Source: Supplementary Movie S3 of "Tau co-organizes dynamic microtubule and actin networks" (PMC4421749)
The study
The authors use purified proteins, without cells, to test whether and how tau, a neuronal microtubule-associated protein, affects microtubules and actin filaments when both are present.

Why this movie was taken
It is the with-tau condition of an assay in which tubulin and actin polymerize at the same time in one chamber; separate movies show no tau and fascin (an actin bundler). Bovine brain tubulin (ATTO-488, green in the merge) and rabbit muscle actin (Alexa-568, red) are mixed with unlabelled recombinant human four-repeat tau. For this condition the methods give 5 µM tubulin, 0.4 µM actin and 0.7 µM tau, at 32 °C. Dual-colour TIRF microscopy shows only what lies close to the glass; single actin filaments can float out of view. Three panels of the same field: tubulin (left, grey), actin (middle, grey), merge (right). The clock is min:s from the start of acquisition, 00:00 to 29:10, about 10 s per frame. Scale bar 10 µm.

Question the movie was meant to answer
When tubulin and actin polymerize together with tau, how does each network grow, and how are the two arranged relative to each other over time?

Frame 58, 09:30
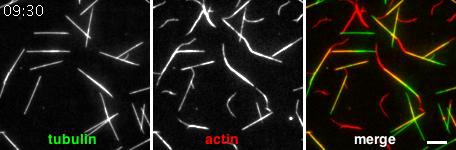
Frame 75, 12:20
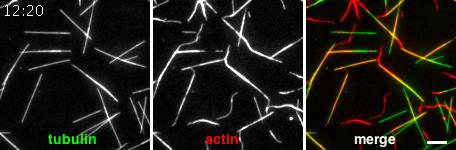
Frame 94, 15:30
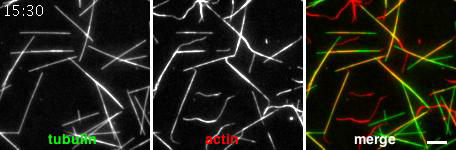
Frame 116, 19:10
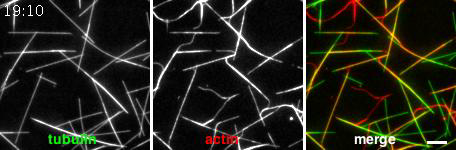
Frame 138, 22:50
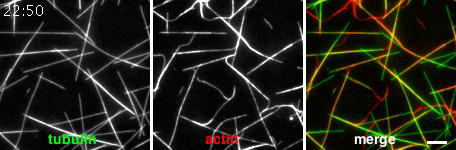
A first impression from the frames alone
An actin bundle bends a microtubule, reversing the usual dominance. Frames: this microtubule end had grown straight and away from the bridge. After it reaches the actin-covered crossing at about 16:40, its shaft bows toward the bridge by 18:00 while the bridge's kink flattens, and the curved shape remains in later frames. Established knowledge: single microtubules are far stiffer than single actin filaments, so strong adhesion or a thick bundle is needed. Inference: pinning at the crossing plus zippering could store bending energy in both polymers, giving a way to estimate adhesion energy per length.

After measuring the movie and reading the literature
Two microtubules bend beside actin bridges
In a mix of growing microtubules, actin filaments and tau, the microtubule pointed out by the first reader bent only after its tip met another microtubule, so its cause is unclear, but a neighbouring microtubule bent toward an actin bridge as soon as the actin caught it, before touching any new microtubule.

What speaks against the claim comes first. The reported microtubule, M1, stayed straight to about 0.1 pixel in frames 84-100 although an actin bundle was attached to its side. It bent between frames 101 and 102, after its tip had reached another microtubule, V, at about frame 98. The bend itself is real: one filament, its end displaced about 1.9 um by frame 105, radius of curvature about 31 um, then about 50 um until the movie ends, with the far side still. Actin on the shaft was carried along, and the bridge's kink flattened mainly because M1 moved to it.

That order suggested collision as the cause, so I tested whether collision is enough. Of four tip-to-microtubule encounters examined in this area, only M1's gave a strong lasting bend. Collision alone is therefore not sufficient either.

The same check turned up a cleaner case beside it. V had no actin bridge at frame 75 and had one by frame 79. A fixed point on its already grown shaft then moved about 0.6 um toward the bridge, its frame-to-frame wobble dropped, and the angle between its upper and lower parts went from about 1 to 10 degrees by frame 96, before M1 or the lower microtubule touched it. The likeliest reading is that the actin bridge captured and drew V's free end. This is one microtubule; with M1, one of two bridged microtubules bent with actin alone. Capture of a chance position could explain part of it.

So an actin bridge can probably bend a microtubule here, but for M1 the actin bridge, direct tau links between microtubules and growth against V cannot be separated. Bends of similar size also occur without tau and without visible actin on the filament (S2, one event) and during merging of microtubules with 3R-tau (one event).

No reversal of stiffness is implied. By textbook rigidity, a 15-um lever needs only about 0.02-0.05 pN to be deflected this far (inferred). The force, the number of actin filaments and the adhesion energy are untested.

The source paper already states that thick actin bundles can shape and deform microtubules growing along them (Fig. 2d,e). Figures 1, 3 and 4 and the supplement text add nothing on it. What is left is a new case of that kind: a side bridge displacing shaft that had already grown. A count of bridge attachments across replicate fields, with no microtubule in reach, would settle it.

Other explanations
1) Actin bridge zips along M1 and pulls it, about 40%. For and against as above; the strongest point against is that M1 stayed straight for at least frames 84-98 with actin attached.
2) Tau links M1 directly to V or D (about 30%). For: M1 ends roughly parallel to D; in S6 3R-tau frames 75-80 a microtubule bends and merges with others. Against: D and M1 remain two lines; 3 of 4 encounters in this field gave no strong bend.
3) Growth pushing against V (about 25%). For: bending follows contact and relaxes as the tip passes; V's upper part shifts left during frames 102-112 while its row-50 point stays at x 83.0, as a push could do. Against: stall not measurable; 3 of 4 encounters gave no strong bend.
4) Artefact, about 5%: opposed by continuous trace, stationary far end and stable brightness.
For V: (a) growth steered along actin rather than shaft pulled: opposed by fixed-row displacement of already grown shaft, 1.2 px in x; (b) thermal position frozen by capture: possible, since the end fluctuated about 0.5 px before, but the displacement continued after capture; (c) contact with the left microtubule: its tip was still several pixels from V at frame 87.

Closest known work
PMC4421749 (source, opened): nearest. Same system; already says thick actin bundles deform microtubules growing along them. Left as new: sideways displacement of already grown shaft when an actin bridge attaches (V, 1 microtubule), and a lasting bend after tip contact (M1, 1 microtubule).
PMC4790857 (opened at passages): transient pinning plus dynein bends microtubules in cells; cites buckling by growth against obstacles. Same: bending around a pinning point; differs: motors, cells.
PMC12402178 (opened at passages): anillin zippers crossing microtubules, enough to detach or break them. Same: passive crosslinker deforming microtubules; differs: anillin, stabilized seeds, no actin-driven bending in the passages read.
PMC5719408 (tau) and PMC10011731 (CLASP2): crosslinking, abstracts only, not opened.

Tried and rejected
My first reading, that collision explains M1 and actin is mostly passive, was narrowed: only 1 of 4 encounters gave a strong bend, and V bent with actin alone. Two microtubules at an angle: rejected. Drift or rotation: far side stationary. Focus: brightness stable. Tip stall: not resolvable. First trace of V was too contaminated near M1's contact and was replaced by fixed-row tracing. The left microtubule's trace jumps in frames 107-116, so only frames 131-141 were used. Filament number: panel clipped. Adhesion energy: not derived, contact partner unknown. S2's no-tau bend does not prove a collision cause: its tip does not stay in contact.

